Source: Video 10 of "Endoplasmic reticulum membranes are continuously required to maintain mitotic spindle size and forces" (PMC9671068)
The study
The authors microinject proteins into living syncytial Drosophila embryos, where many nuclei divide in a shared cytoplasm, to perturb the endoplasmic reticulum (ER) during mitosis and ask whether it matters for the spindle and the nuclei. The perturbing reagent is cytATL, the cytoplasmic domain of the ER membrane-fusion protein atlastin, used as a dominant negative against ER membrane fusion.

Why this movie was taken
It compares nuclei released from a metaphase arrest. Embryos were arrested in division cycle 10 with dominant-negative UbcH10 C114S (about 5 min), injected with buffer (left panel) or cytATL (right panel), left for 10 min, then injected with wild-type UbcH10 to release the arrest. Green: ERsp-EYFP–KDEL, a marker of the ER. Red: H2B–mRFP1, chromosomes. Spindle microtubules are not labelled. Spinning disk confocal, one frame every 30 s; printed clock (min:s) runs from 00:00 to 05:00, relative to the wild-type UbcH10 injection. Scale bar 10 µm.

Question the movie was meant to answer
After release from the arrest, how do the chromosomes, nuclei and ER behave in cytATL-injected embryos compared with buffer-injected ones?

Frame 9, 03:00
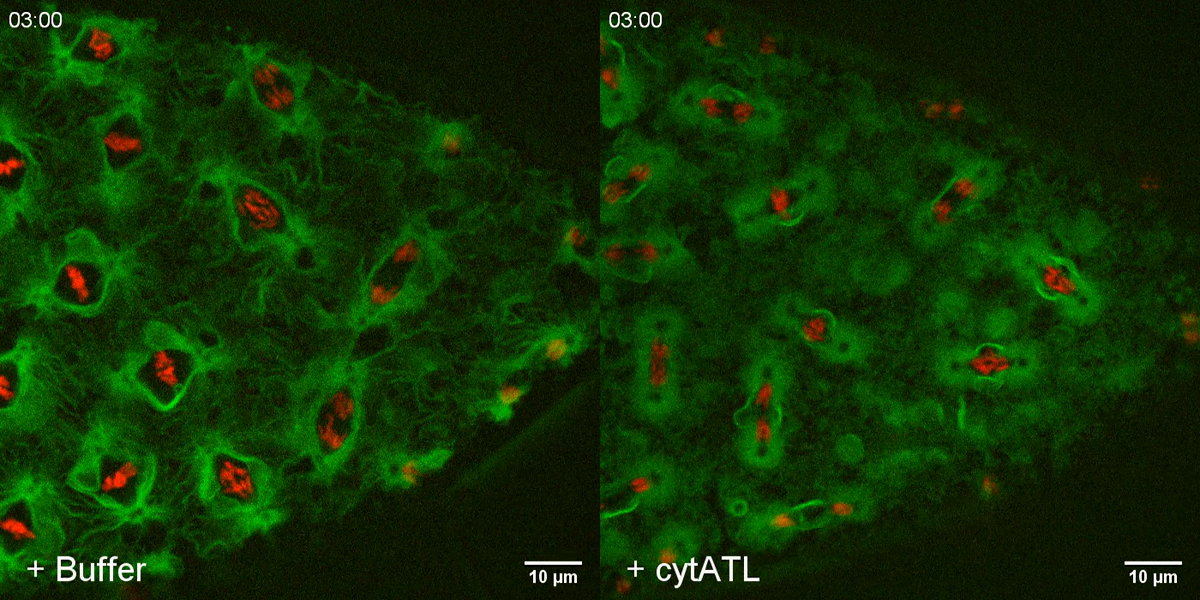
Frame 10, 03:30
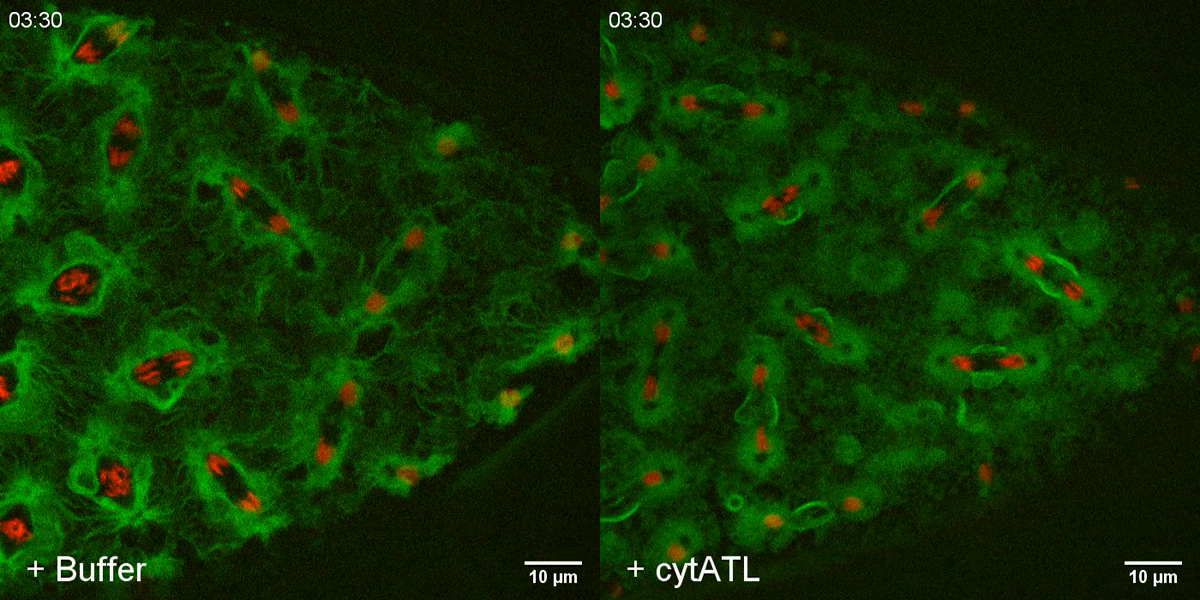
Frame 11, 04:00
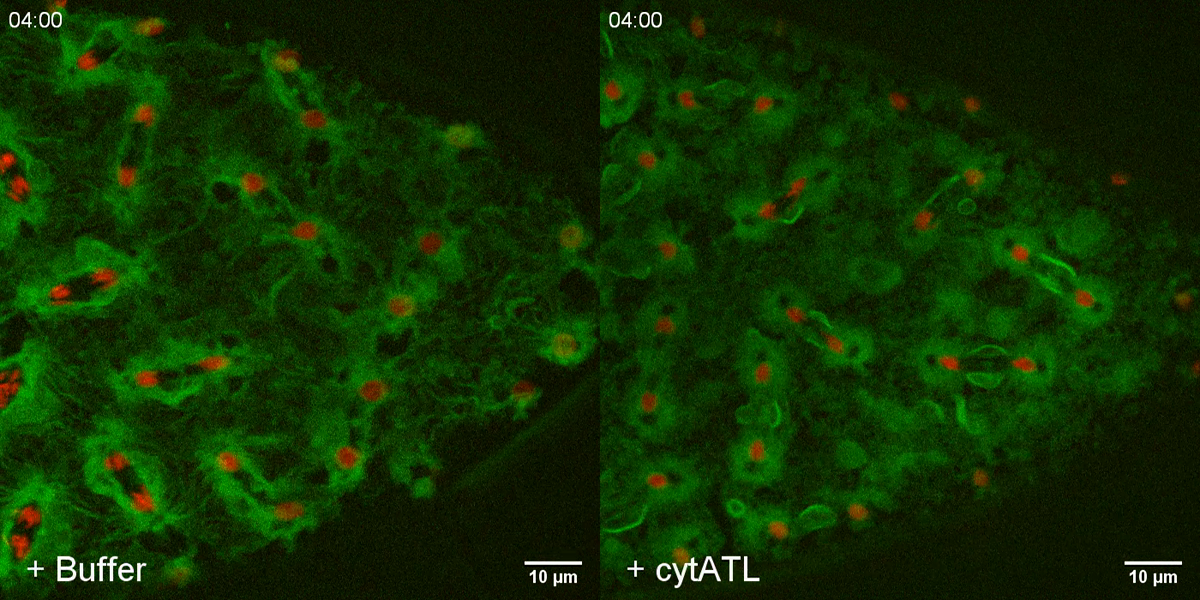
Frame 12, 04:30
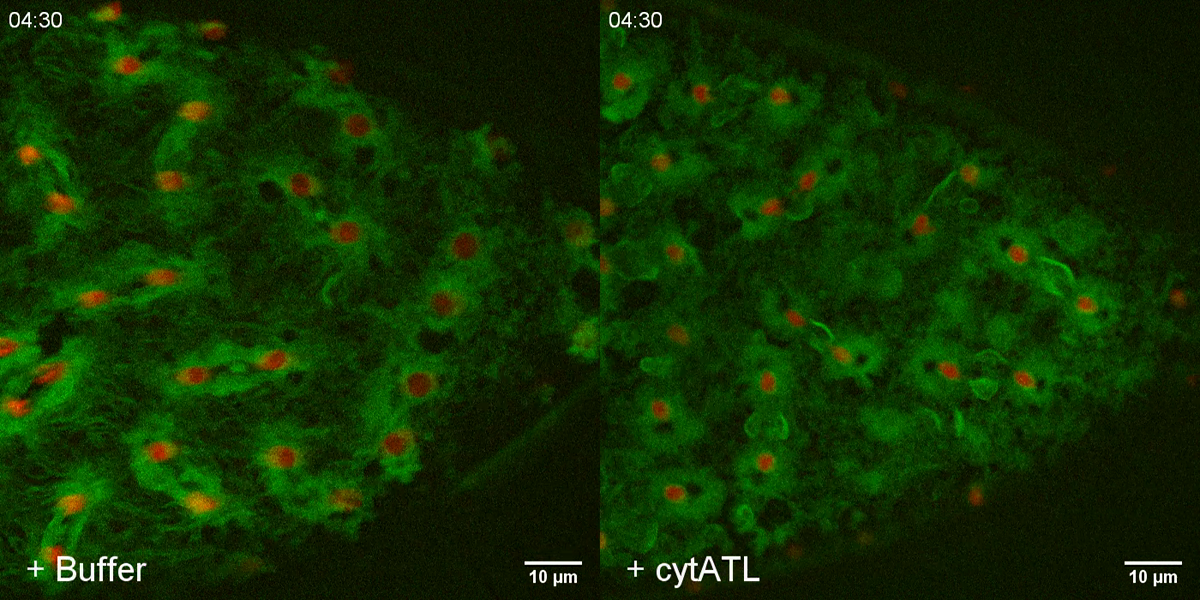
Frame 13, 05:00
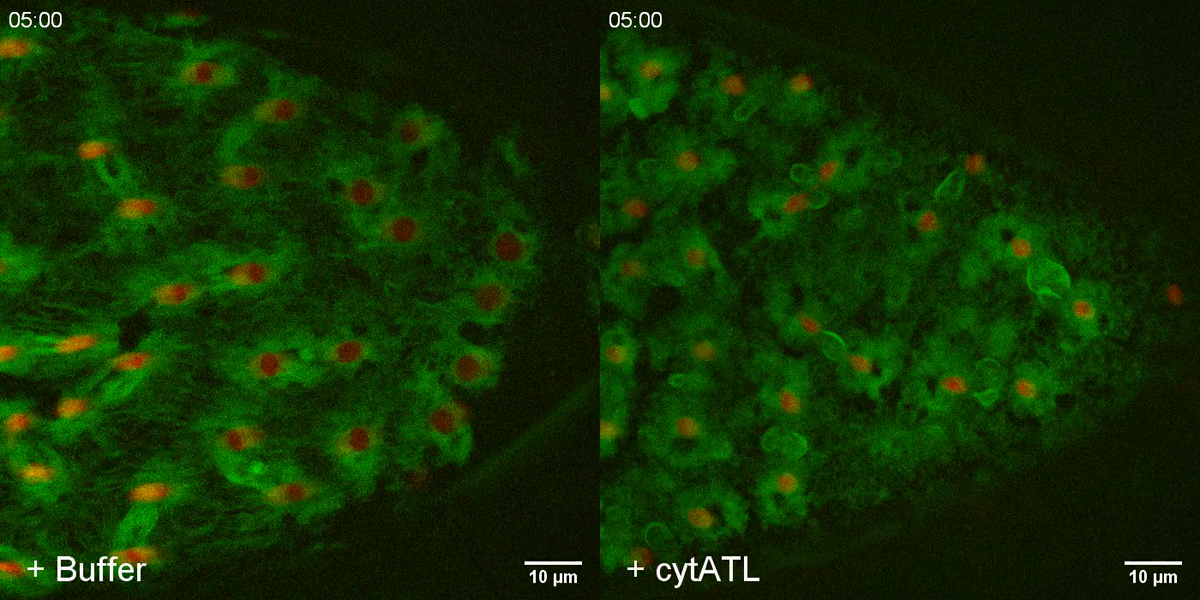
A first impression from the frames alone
Chromosomes separate without atlastin-dependent fusion, but daughter chromatin does not swell. Seen: many sisters in both embryos reach about 12-14 µm apart by 04:00. Buffer masses then grow from about 4 to nearly 5 µm and become smooth and dim, while cytATL masses stay near 3 µm and compact, even in pairs that split by 03:00. Known: nuclear growth needs a sealed envelope, import and added membrane. Inference: blocking ER fusion harms nuclear re-formation more than chromosome movement. Part of the size gap is inherited, since cytATL plates were already shorter (about 5.3 against 7.4 µm), but the lack of further growth is not. The movie stops too early to tell delay from failure.

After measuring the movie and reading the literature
Daughter nuclei stay small when ER fusion is blocked
In the one filmed fly embryo with ER membrane fusion blocked, chromosomes separate but the daughter chromatin hardly swells over about the next two minutes (6 of 6 tracked pairs), whereas in the one control embryo all 7 tracked pairs swell strongly; why is untested.

Whether blocked ER fusion causes this effect is untested: the movie has one embryo per condition, no release control with the dead protein, and no envelope or import marker.

When a fly embryo nucleus finishes dividing, each compact chromosome set is wrapped in membrane and swells within minutes. Video 10 releases embryos from metaphase with or without cytATL. The paper measures how fast and how far sisters move, not what the daughters become.

I tracked sister pairs from their own separation. All 7 buffer pairs swelled: minor axis grew 0.60-1.01 µm/min. All 6 cytATL pairs grew less, 0.05-0.40 µm/min, with no overlap. About one minute after separation, chromatin areas were 14.0 µm² in buffer and 6.9 in cytATL. My first alignment assumed too slow a separation; repeating it at three speeds did not change the result.

One serious artefact exists. Buffer cytoplasm surges sideways by up to 65 pixels per frame at the end and smears its nuclei; cytATL hardly moves. Late buffer areas are therefore inflated. Before the surge, between 03:30 and 04:00, 5 of 5 buffer pairs already grow (1.11-1.50-fold) and 0 of 4 cytATL pairs exceed 1.04. Two unperturbed embryos in V1 swell like buffer.

Part of the gap is inherited. CytATL chromatin starts smaller, and plates shorten after cytATL in V5. That does not account for 1.24-fold against 2.58-fold growth.

The ER channel is suggestive only. ER signal over chromatin rises in 6 of 6 cytATL pairs, but also in 3 of 7 buffer pairs, and half of buffer masses show no clear ER-free zone at 05:00. Integrated H2B is similar over time on average but varies between buffer pairs, and the oldest edge nuclei lose signal.

The likeliest reading is delayed or failed re-formation or expansion of the nuclear envelope. It fits earlier work: ER feeds nuclear growth in this embryo, and the nearest paper shows that atlastin inhibition slows envelope protein targeting in human cells. The main rival is slower mitotic exit: the missing surge fits it, while similar anaphase timing argues against it. A peculiarity of this embryo remains possible, and the film ends too soon to tell delay from failure.

What is new is a fast swelling defect after acute inhibition begun in metaphase. It is a new case of a known kind, and deserves several embryos, the R192Q control, lamin and import reporters, and ten more minutes of filming.

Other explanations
1. Slower or incomplete mitotic exit in the cytATL embryo (about 20%). For: the large cytoplasmic surge of the buffer embryo is absent; some cytATL pairs separate slowly (2.7 µm/min in one). Against: anaphase starts at similar times in the two embryos; published separation velocity does not differ (Fig 5I); a V1 embryo with little flow by eye still swells. Not tested by a cell-cycle marker.
2. Embryo difference or injection damage (about 15%). For: N=1; starting H2B 42k vs 68k. Against: every cytATL pair is affected. Cannot be excluded.
3. Inherited smaller chromatin (about 5% alone, contributes). Fold growth 1.24 vs 2.58 argues against it as the whole cause.
4. Imaging artefact (about 5%). Motion inflates late buffer areas, and focus loss affects the oldest edge nuclei; low-motion frames keep the difference (5/5 vs 0/4 pairs above 1.1-fold).

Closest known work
PMC5587084 (opened at passages), the nearest: cytATL and atlastin depletion in human cells slow envelope protein targeting; depletion mislocalises nucleoporins and leaves envelope proteins in the ER of early-G1 twin cells. Same: reagent class and a nuclear-envelope defect, partly post-mitotic. New here: acute addition during metaphase in a fly embryo, with failed chromatin swelling within minutes.
PMC4967450 (opened): ER feeds 2.5-3-fold growth of nuclear surface in fly blastoderm; no atlastin perturbation found in passages.
PMC5021524 (opened): atlastin forms and maintains the ER network; no post-mitotic nuclear growth in passages read.
PMC2048824 and PMC9296133 (abstracts only): reticulon 4a and nuclear envelope growth; Ndc1, pores and nuclear growth.
PMC9671068 (source, opened): same movie, spacing only.
Ten searches of open titles and abstracts found no report of this swelling defect; that is a limited search.

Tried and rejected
Discarded: first buffer tracking with wrong drift sign (fixed); age alignment at 4.6 µm/min and pair (1,2) (replaced). Rejected as whole causes: motion smear, younger age of cytATL daughters, inherited size. Results against my reading: ER signal over chromatin also rises in 3/7 buffer pairs and half of buffer masses lack clear exclusion at 05:00; ER ratio does not differ at younger ages (p 0.07, 0.74, 0.30); one buffer pair shows no growth across the motion; integrated H2B is not constant in single buffer pairs; cytATL pairs do grow slightly. My first report overstated constant H2B and ER exclusion. V9 is no second test because mitotic exit is absent.

